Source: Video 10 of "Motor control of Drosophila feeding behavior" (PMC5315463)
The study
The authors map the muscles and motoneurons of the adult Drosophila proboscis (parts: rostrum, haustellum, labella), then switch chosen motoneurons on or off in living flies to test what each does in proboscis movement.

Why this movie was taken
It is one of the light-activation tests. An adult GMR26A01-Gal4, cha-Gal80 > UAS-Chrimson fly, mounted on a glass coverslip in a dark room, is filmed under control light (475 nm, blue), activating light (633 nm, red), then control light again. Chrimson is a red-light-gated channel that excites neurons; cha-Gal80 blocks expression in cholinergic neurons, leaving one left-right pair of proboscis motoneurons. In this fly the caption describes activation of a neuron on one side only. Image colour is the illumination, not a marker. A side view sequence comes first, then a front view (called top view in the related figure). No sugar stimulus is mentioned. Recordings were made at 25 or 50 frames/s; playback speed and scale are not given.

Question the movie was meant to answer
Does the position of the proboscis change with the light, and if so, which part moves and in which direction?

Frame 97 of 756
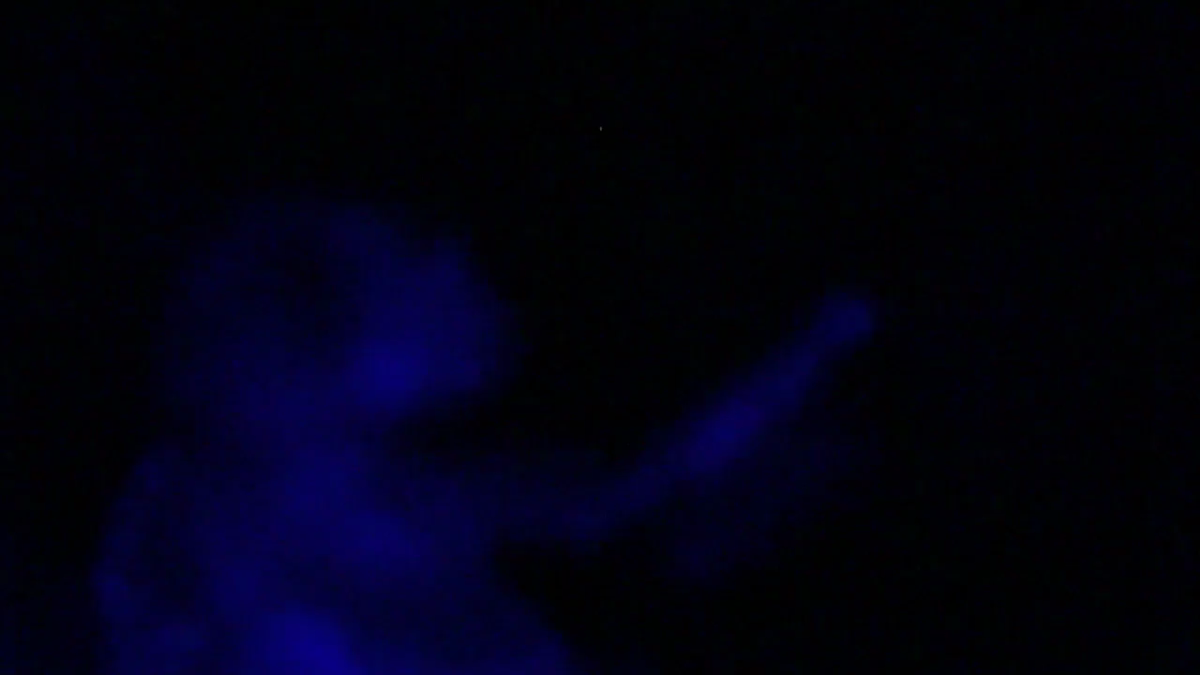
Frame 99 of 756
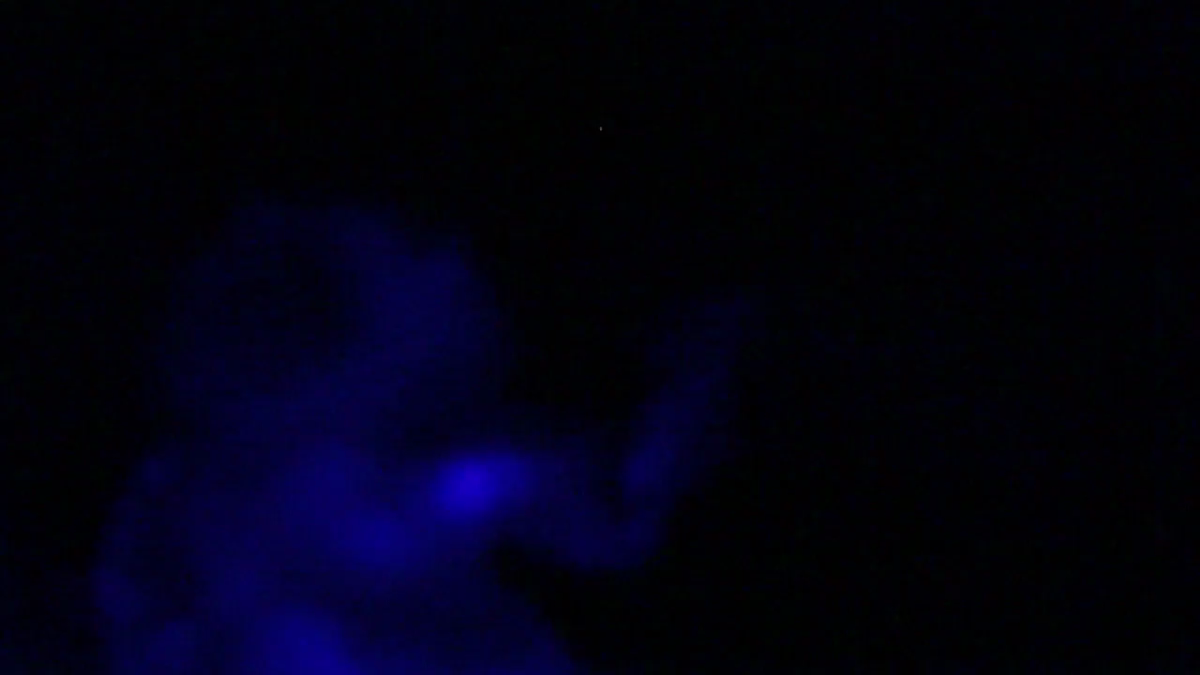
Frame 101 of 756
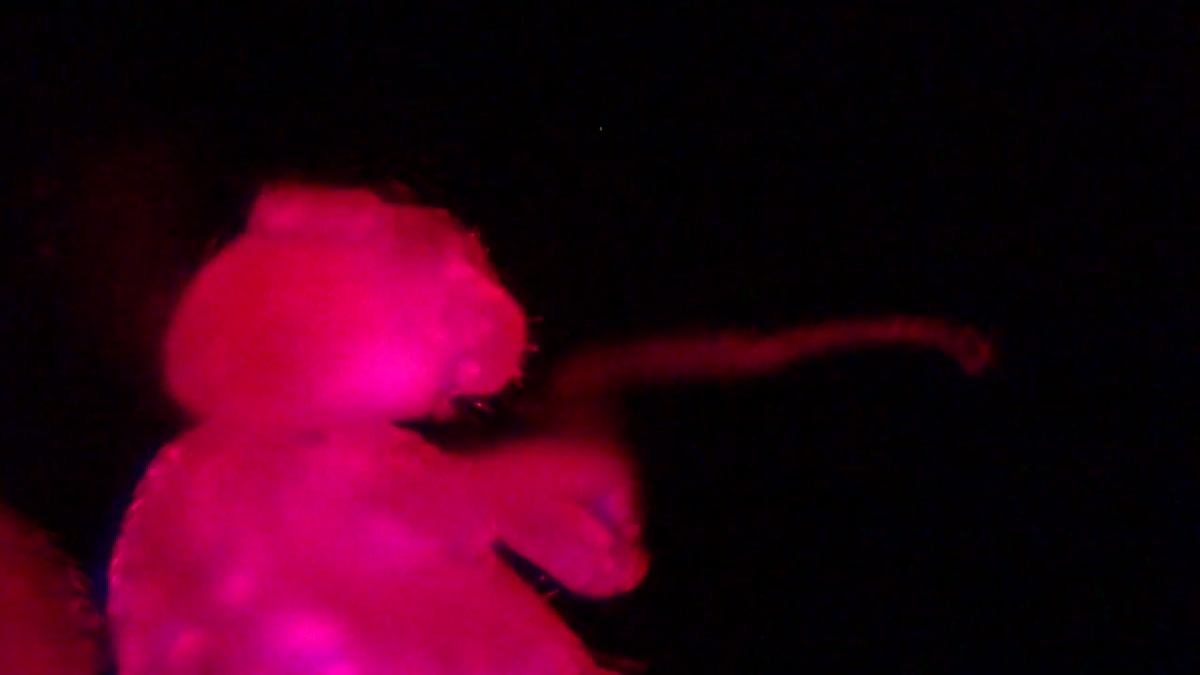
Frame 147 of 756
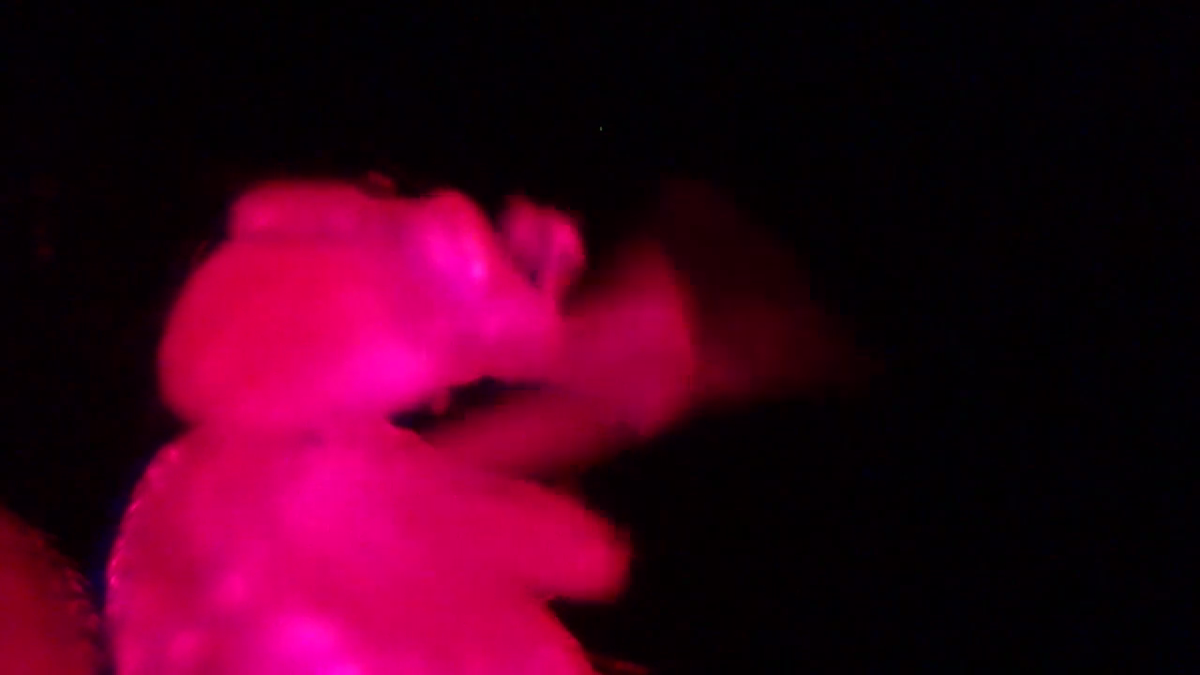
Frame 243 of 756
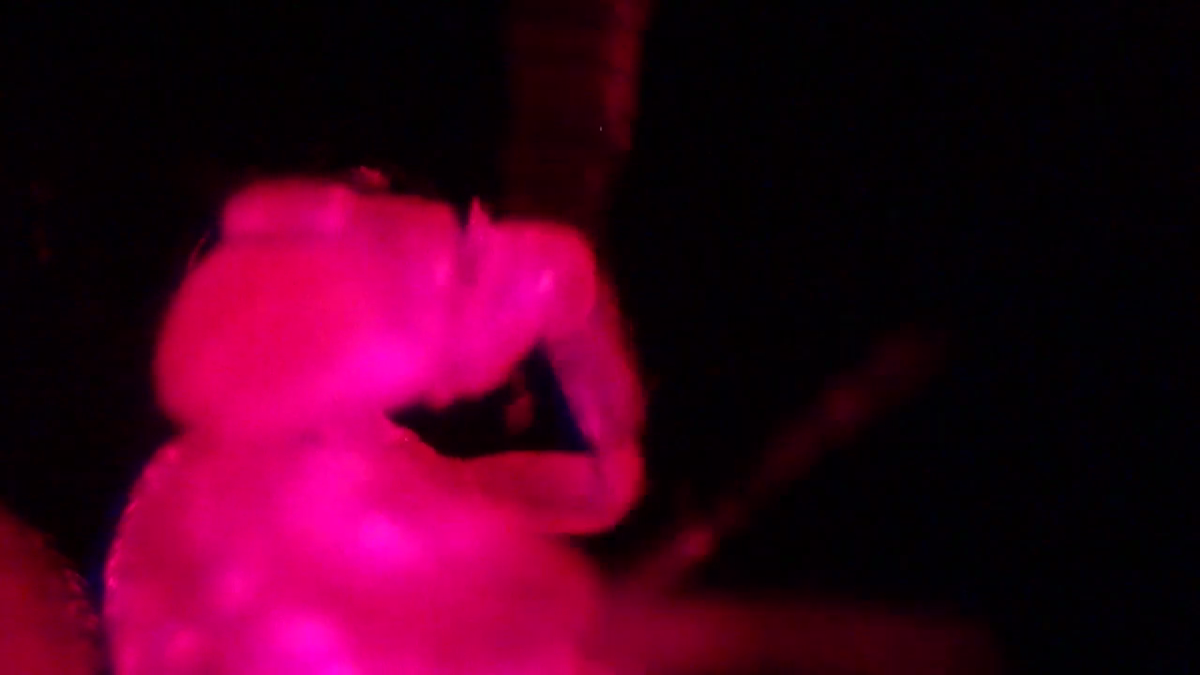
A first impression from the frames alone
Proboscis repeatedly retreats and re-extends under constant activating light. Seen: the tip reaches near-full advance by about 129, falls to about 40% of the peak near 219, returns almost to the peak near 237-239, then folds abruptly by 243, all under continuous red light. Established: Chrimson excites neurons under red light, and flies have separate proboscis retractor muscles. Inference: the return to near peak argues against simple channel desensitization or muscle fatigue. Retractors under the fly's own control may be opposing an imposed protractor command, perhaps triggered by proprioceptive feedback that the posture is unintended. If so, the organ's position reports a contest between imposed and self-generated motor output.

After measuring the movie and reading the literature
Light-extended proboscis drops and recovers amid leg sweeps
While red light holds a fly's feeding organ out, it drops back and comes out again five times, and in four of the five drops one of the fly's forelegs is over or just under it, but the film cannot show whether the leg pushes it or the fly pulls it in.

What cannot be shown comes first: the film has no muscle recording, no depth and no fly without forelegs, so the cause of the movement is untested, and the counted link with leg position is not significant.

The observation is real. In one fly with left MN2 driven by red light, the tip retreats five times and recovers to 0.89-1.04 of its peak after four of them: 0.98 at frame 129, 0.69 at 135, 1.02 at 145, 0.69 at 151, 1.04 at 167, 0.66 at 173, 0.97 at 197, 0.31 at 219, 0.89 at 239, 0.45 at 241. Light was constant, no splice was found, and the head moved about 9 px.

The forelegs sweep throughout. In 4 of 5 retreats a leg is over, in front of or just under the labella during the whole drop. At 169-171 and 241 a tibia stands beneath and the labella rise as they go back, as a push would do. But 36 of 59 steps had leg signal anyway; 8 of 10 large retreat steps had it, where about 6 are expected (one-sided p about 0.16, worked by hand). A simpler score, tried first, went the other way. The slow retreat loses its first 26 px at 199-203 without leg signal, and the tip recovers at 219-227 while a leg is often still there. On the other side, the tip moves outward by about 3.4 px per step when the area is clear and inward by about 3.1 when it is not.

My best account is that a steadily contracted extensor yields to sweeping legs and re-extends, at about even odds. A touch- or grooming-linked retraction is the main rival, and the reader's contest with the fly's own retractors is possible but has no direct support.

Other movies help little. With quiet legs, the TrpA1 fly is nearly steady. The bilateral Chrimson fly keeps its forward position but drifts upward. Video 9 shows displacement in leg sweeps by eye only. In this movie's front view one activation stays extended to light-off without a slow retreat, though tracking is reliable only from 607.

The source paper uses the movie for direction and expects constant posture; Figure 6, its supplement, Figure 9 and Supplementary file 1 show no time course. McKellar et al. (PMC7316511) already state that forced movement may evoke other movements or feedback. What remains is a description of one fly, of low interest.

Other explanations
1) Touch-evoked or grooming-linked active retraction added to or instead of a push: about 20%. For: palps and rostrum fold in with the slow retreat (21 views of 209-225 in 20); the paper says the proboscis moves in a grooming programme. Against: a displaced joint re-extending slowly looks the same. Untestable here. 2) Self-generated retractor activity opposing the imposed drive, perhaps by proprioception (first reader): about 17%. For: 199-203 begins without leg signal; retractor motoneurons exist (GMR58H01). Against: no comparable slow retreat in the front view; no direct evidence of antagonist activity. Not excluded. 3) Desensitisation, fatigue or weak one-sided drive: about 8%. For: lower level after 243. Against: recovery to 0.89 at 239; front view still extended to light-off. 4) View: part of the x-swing is yaw of an asymmetric haustellum: about 5%. 5) Light change, splice, drift, segmentation: below 2% for the large cycles.

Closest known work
PMC7316511, McKellar et al. 2020 (opened by keyword passages): nearest. CsChrimson drive of proboscis motor neurons; the Discussion says forced movement of one part may make a fly move another, or cause afferent feedback that activates other motor neurons, and cites passive joint forces. Same: the general idea. Differs: angles taken at the frame of maximal movement; no time course of retreat and re-extension and no leg contact found in the passages read. PMC5315463 (source, opened): constant posture expected; proboscis part-extended in grooming. PMC9882754 (opened, keywords gave no match; abstract only): labellar mechanosensory neurons feed onto proboscis motor circuits, studied in food texture. What is left as new: only the descriptive time course of five retreats in one fly.

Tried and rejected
Forward-strip leg score: did not predict retreats and went the wrong way. Two-strip score: 8 of 10 large retreat steps against 36 of 59 steps overall, p about 0.16, chosen afterwards; the underside strip is undefined where the tip is low, so some leg contact is missed. Template tracking: Video 6 steady only in high-score frames, with vertical drift up to about 20 px; Video 7 horizontal shift within about 26 px over 142-173 but vertical drift of about 50 px upward, then a drop at 174; Video 9 matches often failed behind legs. Front view: reliable within about 10 px at 623-637 and 645-653, with brief jumps of 60-90 px at 617-621 and 639-643; unreliable before 607, so its lack of slow retreat there rests on the eye. Light change, splice and head drift tested and rejected. Frame rate unknown, so no times in seconds.

